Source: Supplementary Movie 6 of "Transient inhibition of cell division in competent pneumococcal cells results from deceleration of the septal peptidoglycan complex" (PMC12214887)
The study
The authors use live fluorescence microscopy to study cell division and cell wall (peptidoglycan) synthesis in the bacterium Streptococcus pneumoniae, with and without competence, a temporary state for taking up DNA that they switch on by adding a peptide (CSP). They tag several division and wall-synthesis proteins and compare their behaviour.

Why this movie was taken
It belongs to the basic description of the tagged proteins in growing cells; the caption mentions no CSP. The cells (strain WT gfp-pbp2b) make GFP-PBP2b from its native locus. PBP2b is a transpeptidase that works with RodA in peripheral (elongation) wall synthesis. Cells lie flat on an agarose pad at 37 °C, most likely imaged by TIRF, which favours signal near the coverslip. Grey level is GFP signal. Left: time sequence, one frame every 3 s, clock 0 to 237 s. Middle: average projection of the sequence, scale bar 1 µm. Right: kymograph for the signal marked by the arrowhead; a small cursor moves along it to show the current time.

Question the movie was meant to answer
Where is the PBP2b signal in growing cells, and does it change over time, and if so how?

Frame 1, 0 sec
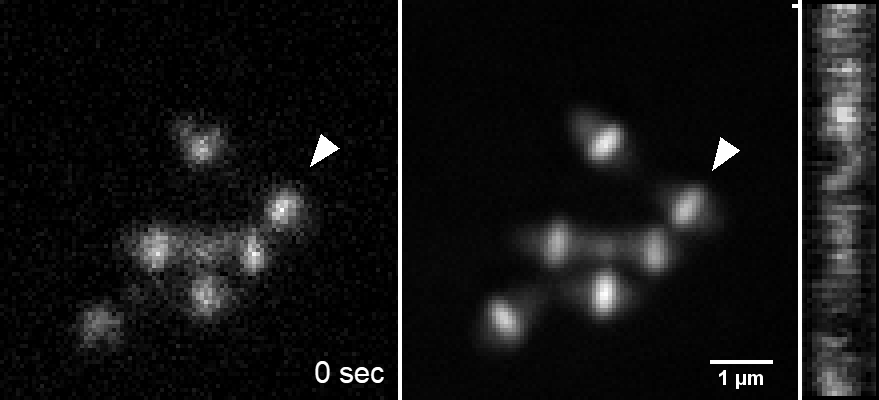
Each of these pneumococci concentrates PBP2b at one or two zones, probably sites of wall growth at midcell. Pneumococcus is ovoid and lacks MreB, so it builds both its septum and its side wall near the division ring. There RodA polymerises glycan strands and its partner PBP2b crosslinks them into the old wall, pushing the cell halves apart, while FtsW and PBP2x build the septum. PBP2b is anchored in the membrane by a single helix, so a molecule can join a working synthase complex or diffuse freely. In other work, PBP2x has been seen to move around the ring, powered by synthesis; the movie asks where PBP2b sits over four minutes and whether it moves or exchanges.

At 0 s, GFP-PBP2b forms six main patches, uneven and noisy, which the time average resolves into short bands about half a micrometre long. Two bands are joined by weaker signal, probably two daughter cells that have already set up new growth zones, with leftover or diffusing PBP2b between them. No outlines are shown, so cell boundaries are inferred. At the arrowhead, PBP2b is enriched in one compact zone, brighter in places, but a single frame cannot separate clustering from noise or show motion.

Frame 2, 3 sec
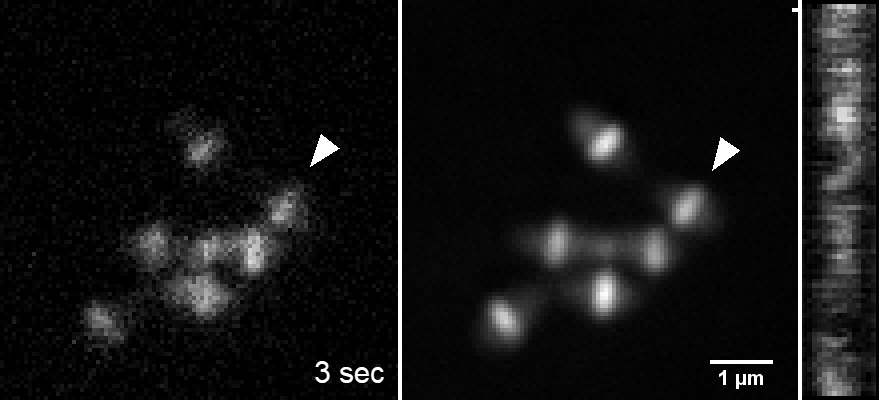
Over these 3 s the growth zones stay put, while the PBP2b seen within and around them is redistributed. All six patches remain where they were, as expected if the division machinery holds the zones in place and individual molecules come and go. In the presumed daughter pair, one band dims, the other brightens along its length, and the faint signal between them gathers into a small patch, perhaps PBP2b at the old division site or a few diffusing molecules caught there. In the cell just below, PBP2b spreads more widely around its zone.

At the arrowhead, the zone dims and its brightest part lies nearer one end. Synthesis-driven PBP2x moves at roughly 20 nm/s in other work, so it would travel only about 60 nm in 3 s, whereas free membrane diffusion could carry PBP2b several times farther. Fast exchange is therefore plausible, but with so little signal, noise could produce the same differences, so one interval shows no directed movement.

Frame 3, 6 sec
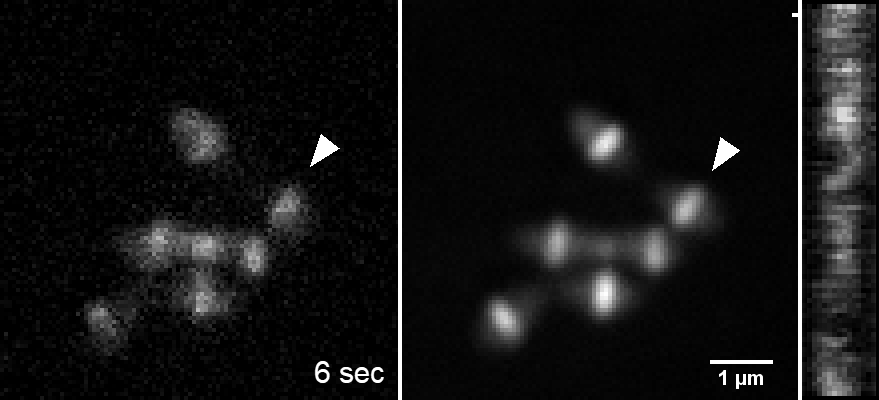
PBP2b appears to trade places between the growth zones and the surrounding membrane, with each cell changing its own way. In the uppermost cell, signal that was mostly one compact band at 3 s now also fills the adjoining region, as if PBP2b had spread over the membrane of that cell half. The time average keeps a weak lobe there, so this region probably holds PBP2b repeatedly. The cell below the daughter pair does the reverse, losing much of its flanking signal. Opposite changes in neighbours argue against a simple focus shift.

Such a spread, over several hundred nanometres in 3 s, is too fast for synthesis-driven movement but fits diffusion of unengaged molecules. Between the presumed daughters, the small patch persists and brightens, making noise alone less likely; its weakness in the average suggests temporary accumulation, perhaps at the old division site. At the arrowhead, PBP2b stays in its zone, with only flicker-sized internal changes and no directed track.

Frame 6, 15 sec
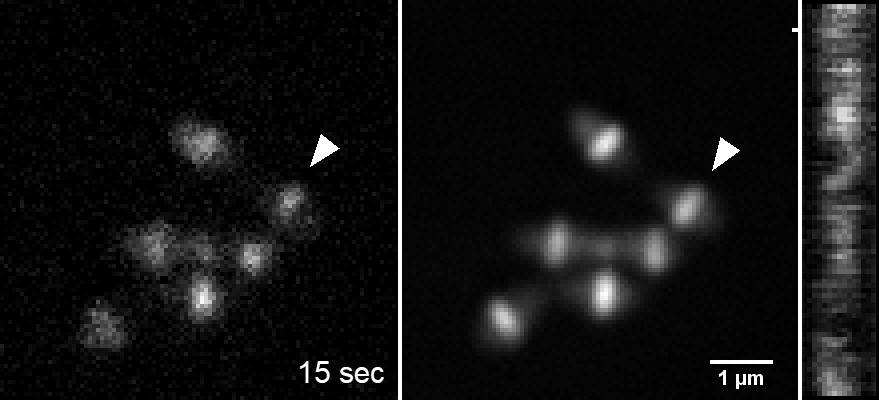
PBP2b keeps shifting between its growth zones and the nearby membrane, and the shifts reverse within seconds, suggesting a back-and-forth exchange rather than lasting relocation. In the cell below the presumed daughters, PBP2b gathers into a compact band by 9 s, spreads by 12 s and concentrates again by 15 s. In the lowest cell, PBP2b disperses from the zone into a thin haze at 9 s, trailing toward one flank, then partly regathers from 12 s. A zone can thus lose part of its PBP2b signal and regain it without moving, as if the division machinery persists while PBP2b comes and goes.

The patch between the daughters fades by 15 s, supporting a brief accumulation rather than a stable third growth zone. At the arrowhead, PBP2b dims and spreads at 9 s, then narrows again, without a steady track. The daughters and the cell below partly sharpen and blur together, so small focus changes may contribute, though other cells do not follow.

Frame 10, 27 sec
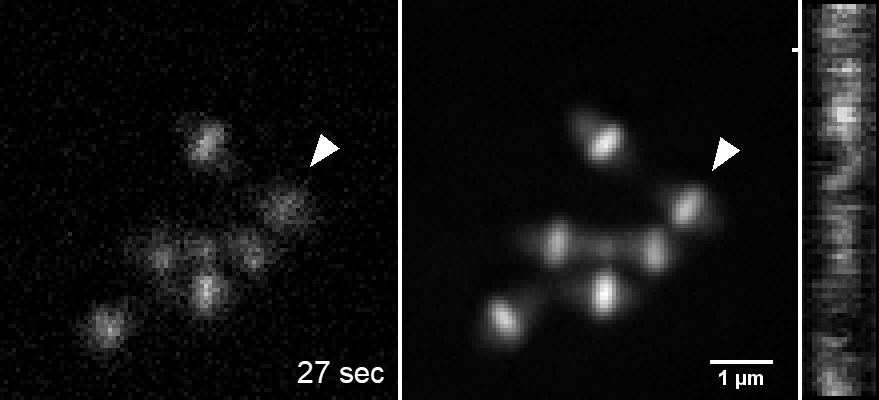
PBP2b keeps leaving and rejoining the growth zones, and now fills whole cell regions for a few seconds. In the left presumed daughter it spreads from its zone at 18 s, covers the membrane toward the other daughter at 21–24 s, then leaves only a small, dim focus by 27 s. In the lowest cell it extends up to about 1 µm along one flank at 21 s and is gone from there by 24 s. Synthesis-driven motion would cover only about 60 nm, so this is probably free diffusion, with molecules also passing to membrane beyond the TIRF field.

The uppermost cell does the opposite, drawing PBP2b from its flanking lobe into one band, as if more molecules were captured there. At the arrowhead, PBP2b dims and spreads after 18 s, with no directed track. The patch between the daughters returns at 18 s and persists, so it is a recurrent accumulation rather than the single brief one I suggested.

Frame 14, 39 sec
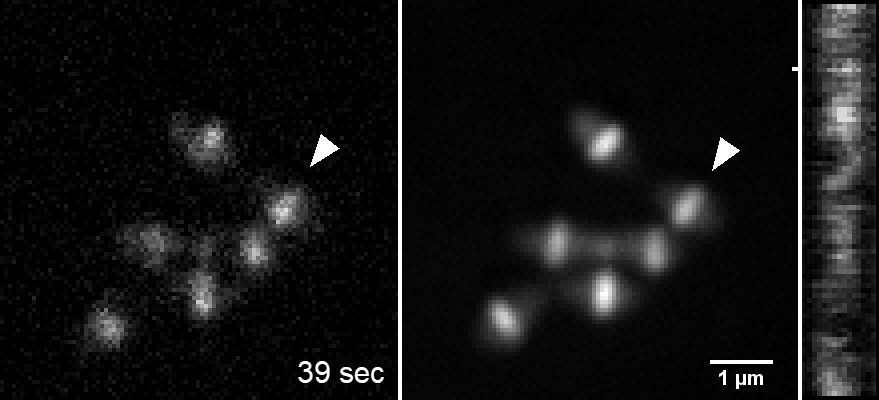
PBP2b returns to a growth zone it had largely left. At the arrowhead, it is dim and spread over the surrounding membrane at 30 s, starts to gather by 33–36 s, and forms a bright, compact zone in the original place by 39 s. This recovery shows the earlier dimming was not simply bleaching; molecules were probably recaptured by the division machinery from nearby membrane or from beyond the TIRF field. The zone refills without a travelling spot, so there is no directed track there.

In the uppermost cell, PBP2b becomes uneven along its band: by 36–39 s most of it forms a compact focus at the end away from the daughters, as if synthase complexes had gathered on one part of the ring.

The left presumed daughter spreads PBP2b over about 1.5 µm at 30 s, up to the patch between the daughters, then shows a thin band at 33 s and a diffuse one again. The cell below brightens at 30 s, then dims by 36 s. The arrowhead cell and right daughter sharpen together at 39 s, so focus may contribute, but the left daughter stays diffuse.

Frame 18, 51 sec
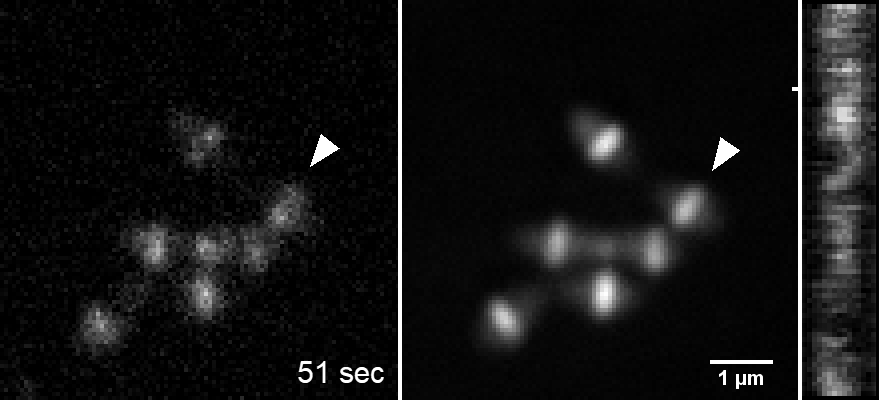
PBP2b now spreads from the right daughter as well, and it accumulates between the two daughters more strongly than just before. Signal extends from the right daughter's zone toward the middle at 42 s and bridges both daughters weakly at 45 s. By 51 s it has condensed into a compact patch about as bright as the right daughter's zone, which has dimmed. The bridge cannot tell a shared membrane from two touching ones blurred together. The patch is probably PBP2b caught briefly at the old division site, or seen where two membranes overlap.

In the uppermost cell, the compact focus sits at the band's end away from the daughters until 45 s. From 45 s signal extends back along the band, and by 48–51 s a second, weaker spot lies at the other end. This redistribution runs along the ring rather than into the flanking membrane, as moving synthase complexes would do, but two spots could also mean new capture at the far end.

The left daughter meanwhile regathers its diffuse PBP2b into a band by 45 s. At the arrowhead, the zone that refilled at 39 s is dim and spread by 45 s, then partly recovers without a directed track. Because neighbours change in opposite directions, exchange remains likelier than focus alone.

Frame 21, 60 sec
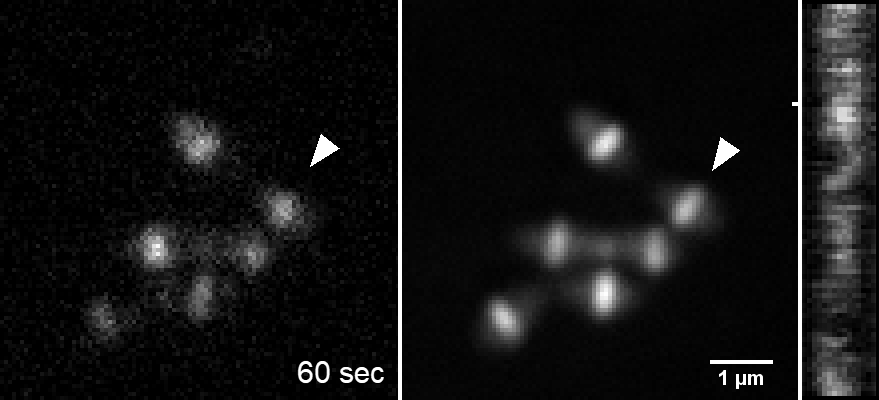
In the uppermost cell, PBP2b shifts along its band toward the end facing the daughters, an early sign of directed movement. Its peak lay near the other end at 45 s, passes the centre by 54–57 s and is about 0.24 µm from its start by 60 s, or roughly 16 nm/s. That is close to synthesis-driven PBP2x (about 22 nm/s, PMC6386697), so synthase complexes moving around the ring are a plausible cause, though filling of the weaker second spot could add to it. The same cell also brightens and refills its flanking lobe, so axial exchange and movement along the ring occur together.

PBP2b leaves the site between the daughters. The middle patch weakens at 54 s, is a small focus at 57 s and barely more than a haze by 60 s; such a short stay fits loosely held molecules better than a stable synthesis site. The left daughter becomes the brightest zone in the field by 60 s, and the right daughter, faint at 57 s, tightens again. Some released PBP2b may have been captured there, or diffused beyond the TIRF field.

The cell below dims as the left daughter brightens, which argues against a uniform focus shift. At the arrowhead, PBP2b gathers into a compact, rounded zone without a directed track.

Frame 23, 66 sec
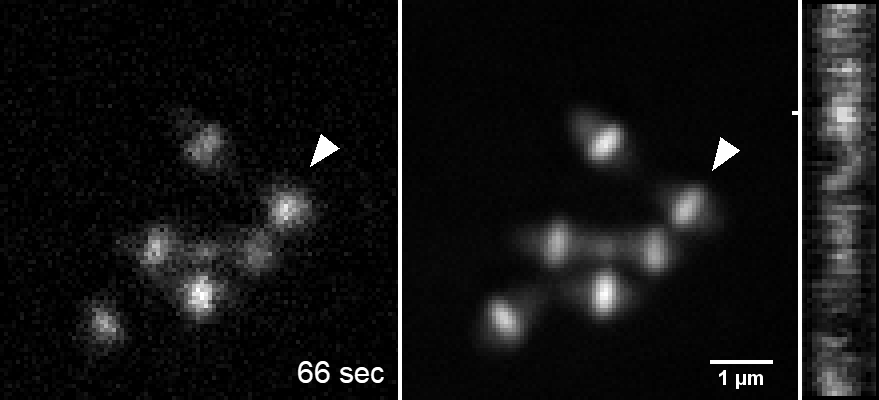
PBP2b is gained by some growth zones while it is lost from others, still without any zone moving. The cell below the daughters shows the clearest gain: its dim band of 60 s brightens by 63 s with PBP2b spread over one flank, and by 66 s the zone is the brightest in the field while that flank still holds signal. The flank does not empty into the zone, so much of the gain probably came from membrane beyond the TIRF field. The lowest cell's zone also refills.

The right daughter spreads PBP2b toward the old division site at 63 s, then only partly regathers it, while a weak focus reappears between the daughters. The left daughter dims slightly. In the uppermost cell the flanking lobe fades and the zone dims too, so PBP2b there probably moved out of the illuminated layer rather than into the zone. The peak of its band has reached the end facing the daughters by 63 s and is near the centre again at 66 s. At the arrowhead, PBP2b brightens in place, matching a bright, roughly straight stretch of the kymograph, with no directed track.

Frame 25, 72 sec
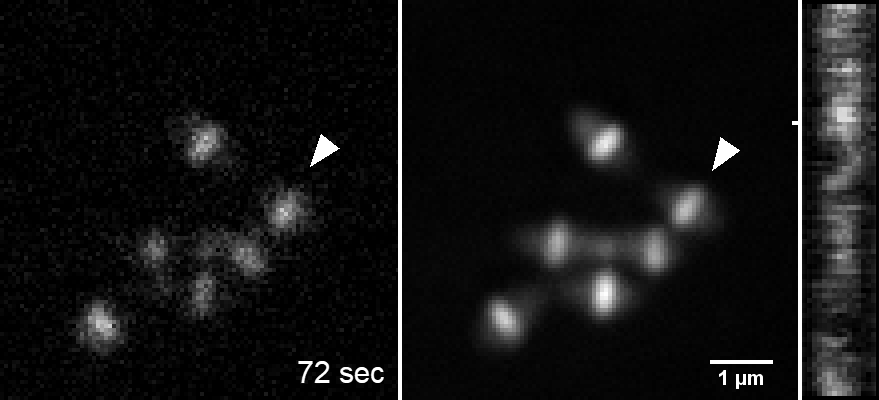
The PBP2b gathered by the cell below the daughters is lost again within 6 s, so that capture was only brief. Its zone, the brightest in the field at 66 s, dims by 69 s as weak signal appears on one flank, and by 72 s the flank has cleared and a thin, dim band remains. This order suggests release into the membrane, then diffusion out of the TIRF field. The remaining band may be PBP2b held more firmly in synthase complexes, while most of the earlier excess was probably loosely bound or merely passing through.

The lowest cell steadily gains PBP2b over the same 6 s, which argues against general bleaching or a uniform focus shift. The left daughter dims to a small focus, whereas the right daughter gathers its diffuse signal into a band, with haze reaching toward the old division site. At the arrowhead, PBP2b is most compact at 69 s, then spreads and dims in place, again without a directed track.

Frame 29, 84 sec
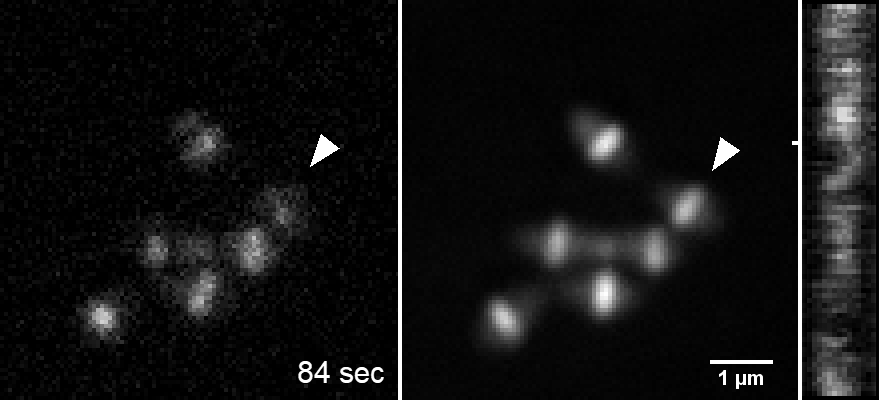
PBP2b again goes through cycles of spreading and regathering, and each cell runs its cycle independently. The cell below the daughters regains what it lost: PBP2b fills a broad area around its thin band at 75 s, condenses into a bright band by 78 s, dims at 81 s and brightens again by 84 s. Repeated refilling suggests its zone keeps its capture sites even when few are occupied. The left daughter spreads PBP2b to both sides by 78 s, then regathers it in place by 81 s.

In the uppermost cell, PBP2b fills the flanking lobe until lobe and zone are similarly bright at 78 s. Both are dim by 81 s, so much of it probably diffused out of the TIRF field.

At the arrowhead, PBP2b stays compact until 78 s, then becomes dim and spread by 84 s, where the kymograph's bright stretch has ended. The adjacent right daughter gathers and brightens meanwhile, which argues against a shared focus change. The lowest cell stays compact throughout, so turnover is not equally visible everywhere.

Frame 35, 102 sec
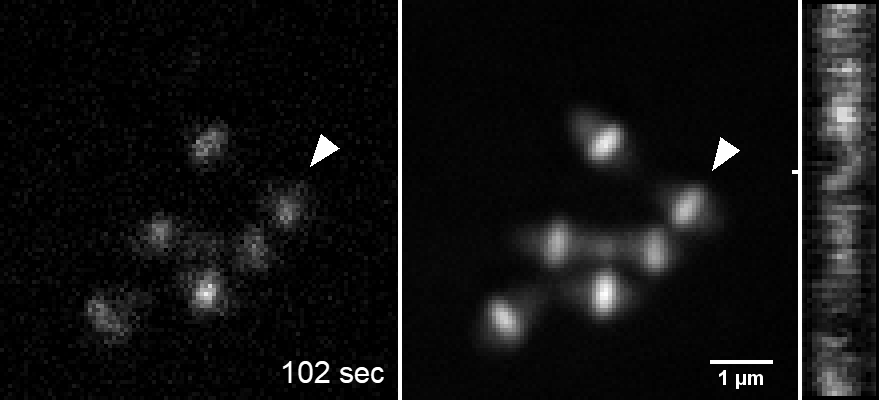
At the arrowhead, the PBP2b left after the dimming begins to move along its growth zone, the clearest directed movement so far. A small focus sits near the end facing the right daughter at 90–96 s, then advances toward the arrowhead: by 102 s its peak has moved about 0.15 µm, matching a slanting line in the kymograph. This is close to 20 nm/s, about the speed of synthesis-driven PBP2x (about 22 nm/s, PMC6386697), and the path runs along the ring, so a group of synthase complexes laying down wall is the likeliest cause. The lowest cell and the cell below keep their band positions, so field drift does not explain it. It shows now probably because less unengaged PBP2b covers it.

In the left daughter, the signal moves the same way at a similar speed: its peak shifts about 0.3 µm from 90 to 102 s toward the band's end away from the cell below. It also spreads PBP2b toward the old division site at 93 s, so diffusion and directed movement probably coexist.

The lowest cell, which had looked steadiest, releases PBP2b onto the flank nearest the cell below by 96 s and is dim and broad by 99–102 s. The cell below dims at 96 s but is bright again by 99 s, so release and recapture remain local. The right daughter forms an arc at 99 s, then dims.

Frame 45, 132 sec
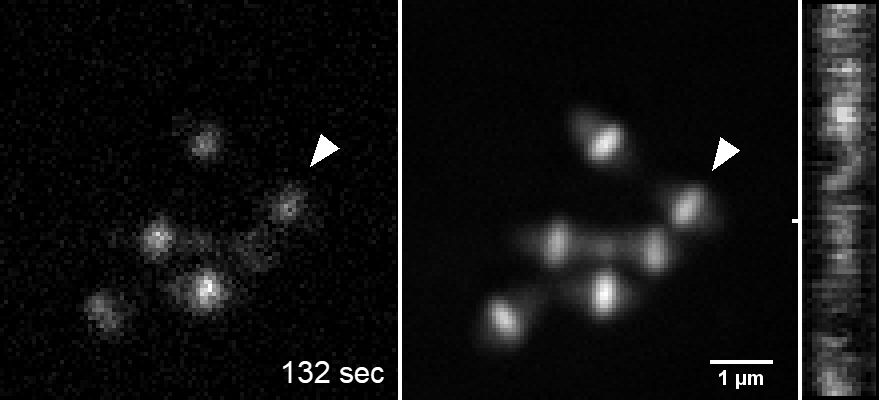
At the arrowhead, PBP2b completes a directed run along its growth zone. The focus moves on past the centre at 105 s and reaches the arrowhead end by 108–111 s, about 0.3 µm from where it started at 93 s, or 15–20 nm/s, drawing the continuous slant in the kymograph. Free diffusion would spread the signal rather than carry a compact focus one way for 18 s, so synthase complexes moving around the ring as they build wall are the best explanation, although the movie has no test of synthesis. The focus then dims at the end of the band, where the ring may curve out of the TIRF field; PBP2b is spread by 114–120 s, recovers in the middle of the zone by 123 s and dims again.

In the left daughter, PBP2b that had shifted to one end of the band spreads along the cell by 108 s and is thinly scattered over about 1 µm by 117 s. A faint band remains at 123 s, and PBP2b regathers from 126 s into a bright, compact zone by 132 s. The capture sites thus probably outlast a near-complete loss of PBP2b.

The right daughter has much of its PBP2b toward the old division site at 126 s and is diffuse by 132 s. The lowest cell condenses to a bright band by 123–126 s, then dims, while the cell below stays filled throughout, so each cell keeps its own timing.

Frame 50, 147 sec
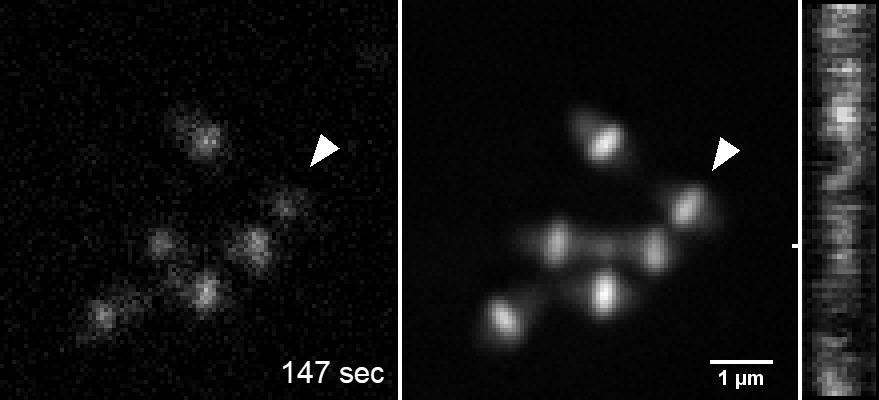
PBP2b is released from one daughter's growth zone and recaptured within seconds, a much faster cycle than its previous one. In the left daughter, PBP2b extends toward the old division site at 138 s, broadens by 141 s and is thinly scattered over about 1 µm by 144 s. Only 3 s later a small, dim focus has re-formed in the original place. The 20–30 s refill before therefore does not set a fixed cycle time, and irregular capture and release of few molecules seems likelier than a regular oscillation.

The right daughter gathers its diffuse PBP2b into a compact zone by 138 s, loses some by 141 s and refills by 147 s. In the lowest cell, PBP2b spreads onto one flank at 144 s and faintly onto both by 147 s, leaving a focus, so molecules probably reach both cell halves. At the arrowhead, PBP2b brightens and lengthens at 141 s, then fades in place, again without a directed track.

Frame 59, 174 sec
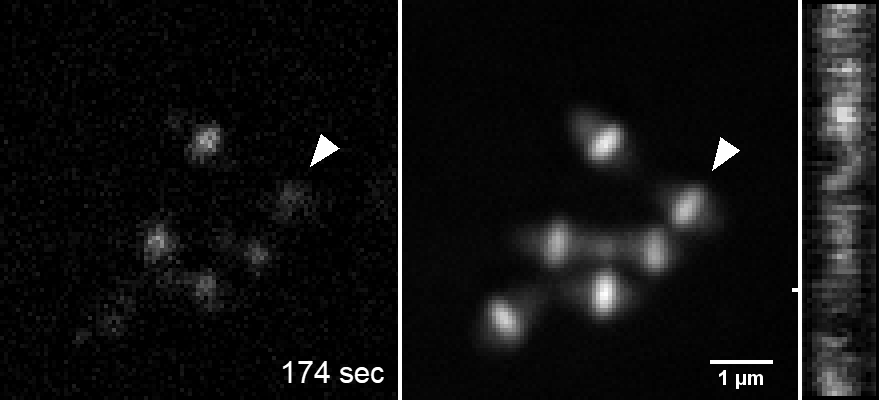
PBP2b in the left daughter moves out along the cell's length and back, not around its division ring. Its zone is bright and compact by 156 s and diffuse by 162 s, with a weaker second patch about 0.4 µm toward the old division site at 165 s. At 168 s even the peak lies slightly that way, yet by 174 s PBP2b is compact again in the original place. Synthase complexes building wall should run along the ring, so this axial excursion fits diffusing PBP2b better.

The uppermost cell fills its flanking lobe to nearly the zone's brightness at 168 s, then clears it by 174 s. Its zone is brightest at the end away from the daughters at 171 s and near the centre by 174 s. The lowest cell spreads from 162 s and its zone is almost empty by 174 s, while the cell below the daughters dims after 156 s. Bleaching may add to these losses, but the left daughter's recovery shows it is not the main cause.

At the arrowhead, PBP2b gathers at 150 s, holds until 162 s, then dims and broadens. From 165 to 174 s the peak of what remains shifts about 0.2 µm toward the arrowhead end, which could be another run along the ring, but the signal is too faint and diffuse to tell that from patchy loss.

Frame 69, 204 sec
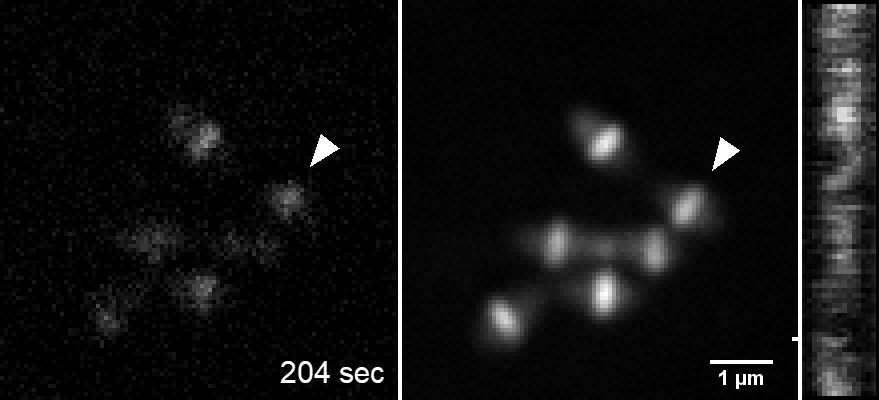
PBP2b almost disappears from the arrowhead cell, then reappears at one end of its growth zone. It is a broad haze at 183 s, thins by 189 s and is nearly gone by 195–198 s. A weak spot returns at 201 s near the arrowhead end, and by 204 s it is a compact patch roughly 0.2 µm from the zone's average centre, matching the dark gap and the off-centre renewed signal in the kymograph. At 198 s the flanking membrane was nearly dark too, so the returning molecules probably came mainly from membrane, or from a part of the ring, beyond the TIRF field. Six seconds is too short for newly made GFP to mature. The uppermost cell stays bright meanwhile, so a field-wide focus loss is unlikely, though a slight tilt of this one cell is not excluded.

In the uppermost cell, the peak continues along the band to the end facing the daughters by 183 s, about 0.27 µm from its place at 171 s and roughly 20 nm/s, then stays there until about 198 s. This repeats the direction of the 45–63 s shift and again fits synthase complexes moving around the ring.

The lowest cell, almost empty at 174 s, fills its zone and one flank by 183 s, gathers PBP2b into a bright focus by 195 s, then loses much of it. The right daughter's broad signal nearly vanishes between 195 and 198 s, leaving weak patches toward the old division site by 204 s, while the left stays diffuse.

